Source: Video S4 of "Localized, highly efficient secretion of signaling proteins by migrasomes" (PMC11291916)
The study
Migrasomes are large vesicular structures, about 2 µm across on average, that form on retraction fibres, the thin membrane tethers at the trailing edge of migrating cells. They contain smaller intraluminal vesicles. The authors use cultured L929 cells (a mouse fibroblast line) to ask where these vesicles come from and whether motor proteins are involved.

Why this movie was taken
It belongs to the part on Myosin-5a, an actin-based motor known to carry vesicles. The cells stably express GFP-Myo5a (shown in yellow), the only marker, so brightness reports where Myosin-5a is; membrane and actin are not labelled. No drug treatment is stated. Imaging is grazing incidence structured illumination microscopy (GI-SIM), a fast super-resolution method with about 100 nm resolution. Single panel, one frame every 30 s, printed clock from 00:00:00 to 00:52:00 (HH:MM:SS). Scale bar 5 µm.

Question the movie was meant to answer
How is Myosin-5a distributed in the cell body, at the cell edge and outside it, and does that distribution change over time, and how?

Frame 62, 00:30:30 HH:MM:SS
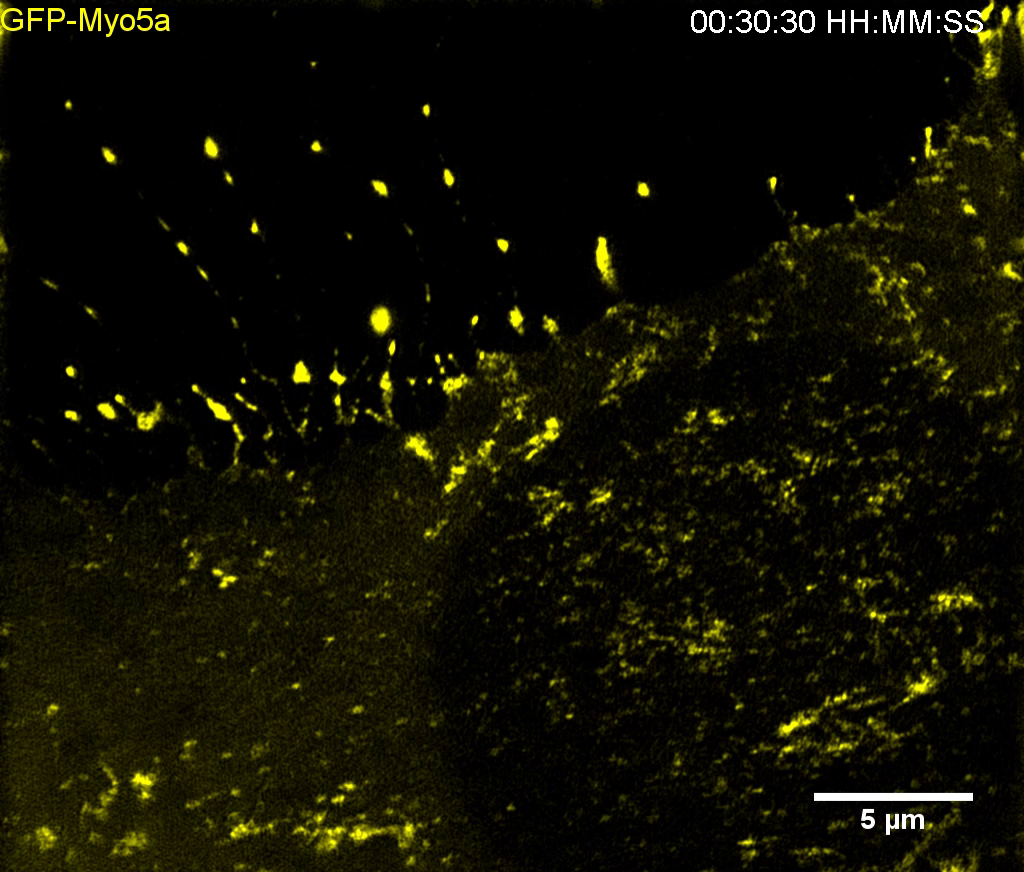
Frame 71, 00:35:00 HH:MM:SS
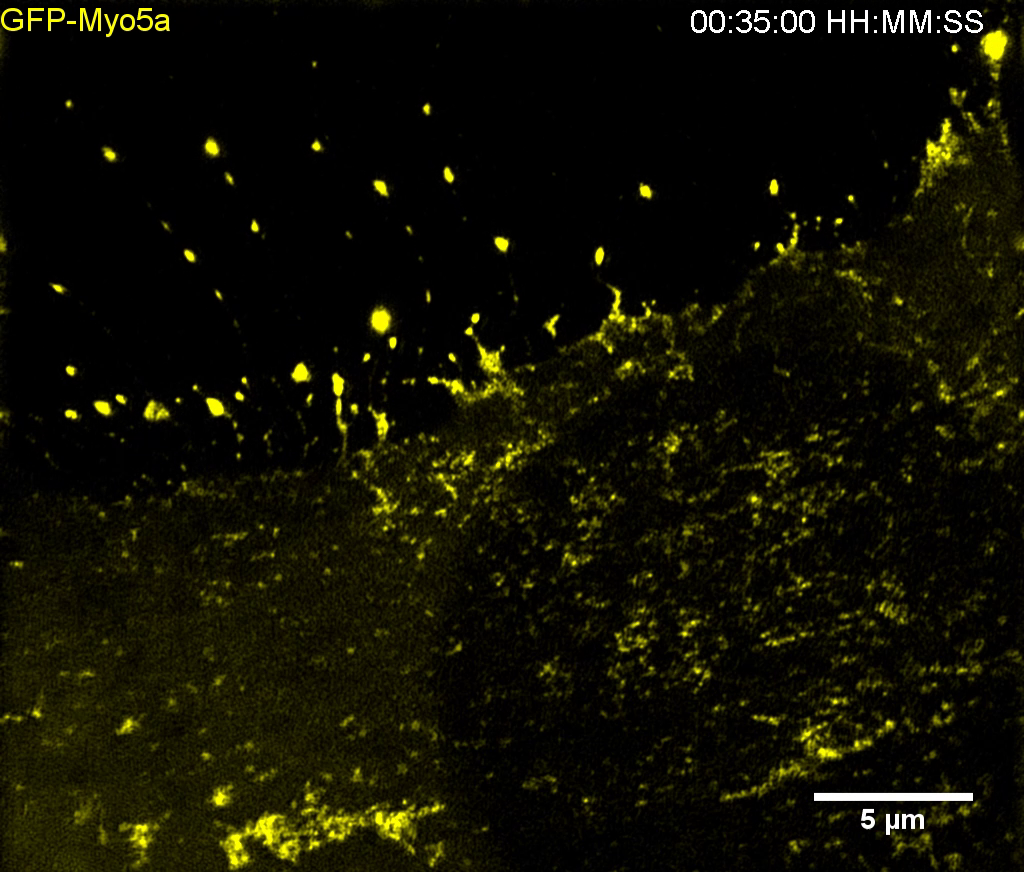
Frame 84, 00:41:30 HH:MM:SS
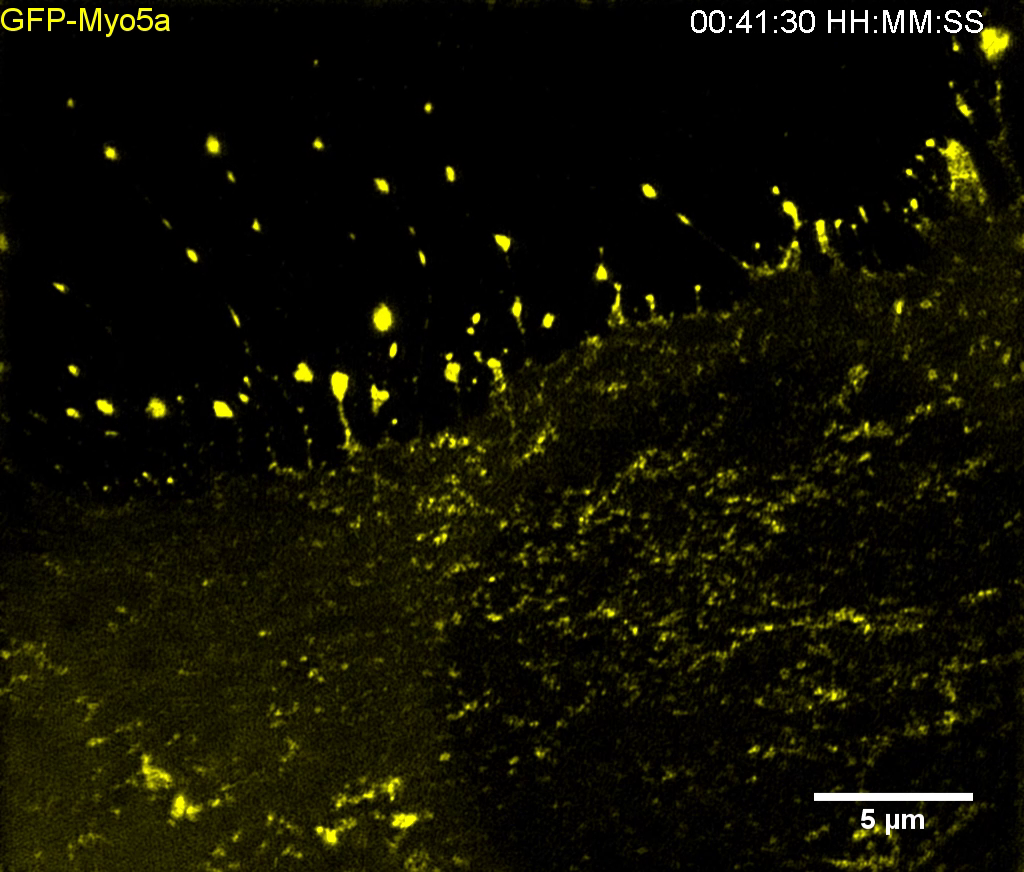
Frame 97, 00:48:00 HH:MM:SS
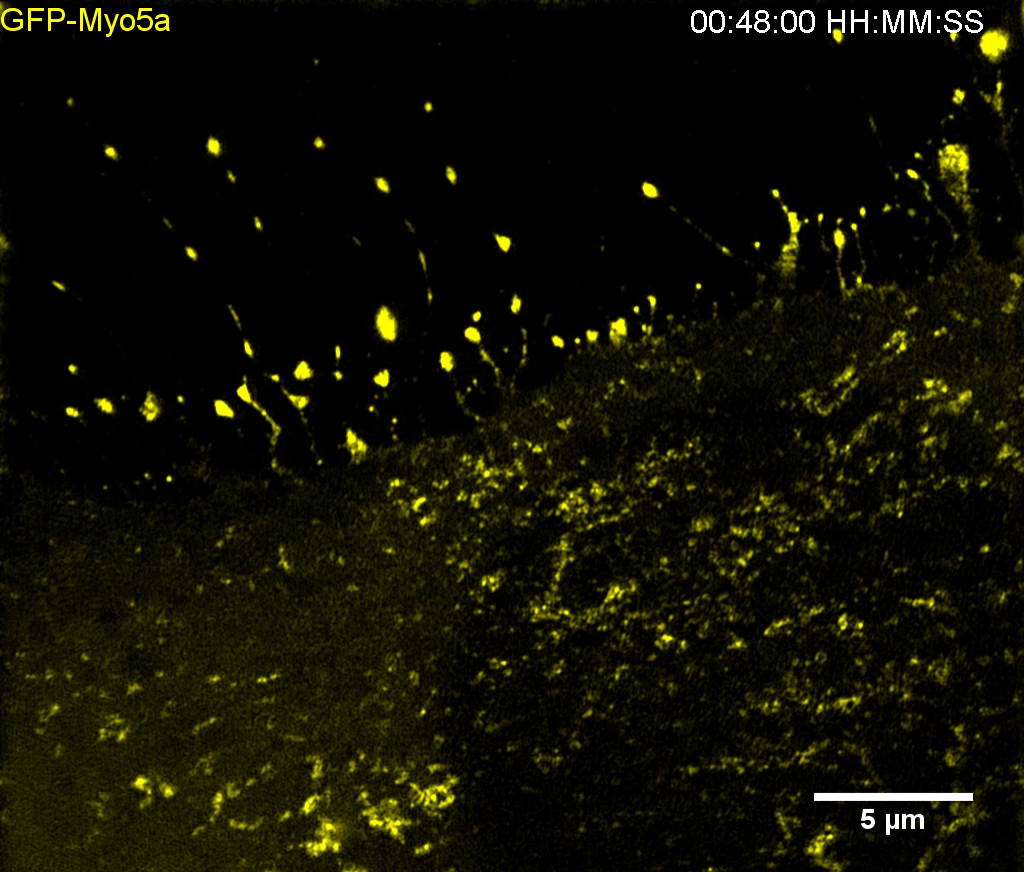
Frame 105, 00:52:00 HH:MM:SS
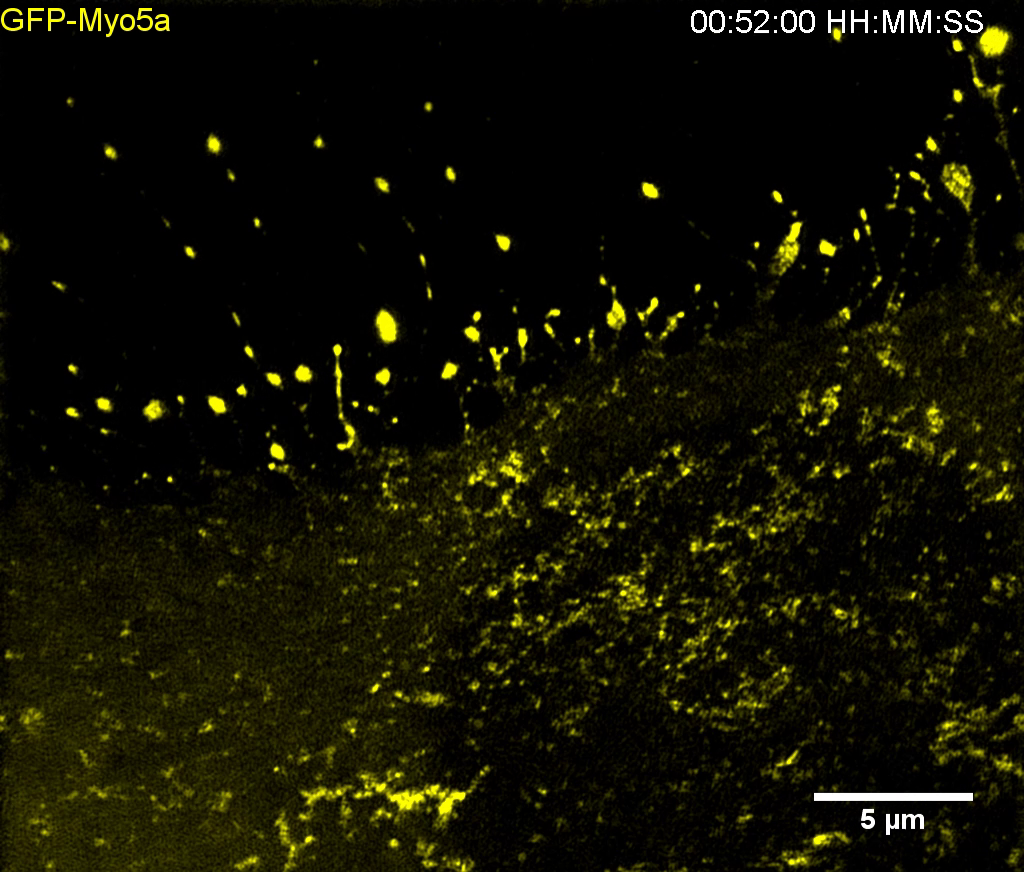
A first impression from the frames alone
Large Myosin-5a bodies outside the cell are taken back to the margin, leaving a small remnant, and one is sent out again to the remnant's site. Frames: motor on a short fibre builds between about 32:30 and 38:30 into a diamond-shaped body roughly 0.8-1 µm wide with a tail. It stays out for minutes, slides to the margin by 47:30-48:00 while a small focus stays at about its old place, and at 52:00 a line about 3 µm long runs from the margin to that focus. The elongated stalked mass midway along the edge also collapses into the margin around 31:00-32:00 after about 15 min outside, leaving a small focus. Knowledge: migrasomes are usually discussed as material left behind, and Myosin-5a as an outward carrier on actin with outward barbed ends. Inference: the outside store may be retrievable until some maturation or capture step, and the remnant may mark the capture site. Membrane tension or actin flow could pull the mass back without a motor.

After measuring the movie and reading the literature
Motor-filled bodies on trailing threads can slide back
On three threads trailing one crawling mouse cell, blobs rich in the motor protein Myosin-5a built up outside the cell and then slid about 1.6 to 1.7 micrometres back to or towards its edge, two of them leaving small specks behind, while most other blobs stayed out.

Migrasomes are usually pictured as one-way deposits: Myosin-5a carries vesicles out along a retraction fibre and the cell leaves them behind. In this movie, on three fibres of one cell, some of that load slides back. Most does not: of 30 long-tracked foci only one, a remnant, moved inward by more than 1 µm, although the tracker missed two of the sliding bodies. The other two-colour movie did not repeat it. No marker or perturbation tests the cause.

The clearest case is the diamond-shaped body near the left of the edge. It stays about 2 µm outside and nearly triples its thresholded area, from 0.13 to 0.37 µm2, over frames 62-83. Its side arm disappears, it stretches, and within one minute it moves 0.9 µm inward; after a pause it covers the rest by frame 97. Signal falls at the old site, then peaks on the shaft, then at the base. That order is what movement gives. Neighbours kept their place and nearly their brightness. Yet the fibre's total fell by about a third, so part is unaccounted for. A second body midway along the edge collapses faster, 1.6 µm in 1.5 min, and a third on a neighbouring fibre moves in at the end.

Three parts of the first reading need correcting. The midway mass did not sit outside for 15 unbroken minutes: it nearly emptied at frames 38-40 and refilled. Its remnant was not an anchor, since it later moved in. The renewed outward line is in the final frame alone, although it reaches both foci left there; one of those places was occupied before the diamond grew. 'Taken back' means to the margin: absorption is not shown.

My preferred explanation is mechanical, and inferred. Early swellings on retraction fibres move, coalesce and shrink back unless tetraspanin-4 stabilises them, and junction bulges disappear within minutes. Arms and forks on the diamond suggest such a junction. Actin flow or motor crowding is the main rival; rearward myosin aggregates are described in protrusions (abstract only). An earlier body slid inward and then stayed out, so sliding need not end in return.

The source text and Fig. 3e show only outward delivery and clusters left behind; Figs S1, S2 and S4 were not opened. I rate this a new case of a known kind, new only in that the moving body is Myosin-5a-filled; one cell, mechanism open.

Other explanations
1. Rearward movement of motor clusters by actin flow or motor crowding, membrane passive: 0.27. For: inward rates 0.3-1 µm/min; rearward myosin aggregates in protrusions are described (opening only). Against: stepwise motion, shape change. Untested: actin unseen.
2. Regulated retrieval with a fixed capture site: 0.05. For: A's foci lie where the last line reaches. Against: B's remnant itself moved in; the y 349 place was occupied before the diamond grew; re-emission is one frame in 1 of 3.
3. Focus change or fibre swap: 0.08. For: grazing illumination, fibre A total drops about a third. Against: ordered distal-shaft-base transfer, neighbours steady. Fibre identity at frame 105 is not proven.
4. Margin overtakes a fixed body: 0.03. Against: body moves in image coordinates while the margin is steady or recedes.
Remainder: other causes.

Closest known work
NEAREST OPENED: PMC9950420. Same: puncta move along retraction fibres and coalesce; unstabilised migrasomes shrink back, TSPAN4 stabilises them. Differs: NRK cells, membrane dye, no Myosin-5a, no sliding of a body to the cell margin in the passages read. Left as new: only that a Myosin-5a-filled body does so, with specks left.
PMC11900186 (opened): junction bulges appear under tension and vanish in 3-5 min; arm bulges merge with the junction. Differs: osmotic or biomimetic, no motor.
PMC7617726 (opened): premigrasomes change shape or shrink back (review).
PMC4558574 (not opened, abstract seen): rearward-moving motor aggregates in protrusions, myosin-XV; possibly closer on the motor side.
PMC2518865 (not opened, abstract): directed particle transport on filopodia or retraction fibres.
PMC11291916 (source, opened): outward delivery only.

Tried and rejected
Stage drift and splices: too small. Bleaching or focus: neighbours steady over frames 80-104, but one-third signal loss on fibre A leaves partial defocus possible. Margin overtaking: rejected; the margin detector is noisy and fails in the B window after frame 90. Census: 29 of 30 long tracks did not move in >1 µm, and bodies A and C were not caught, so no return frequency. S3 tracking: slow drift and edge-mask changes contaminate it; T4 near puncta is dominated by compression blocks. Counterexample: an earlier large body was pulled inward at frames 30-36 and then stayed out to the end.

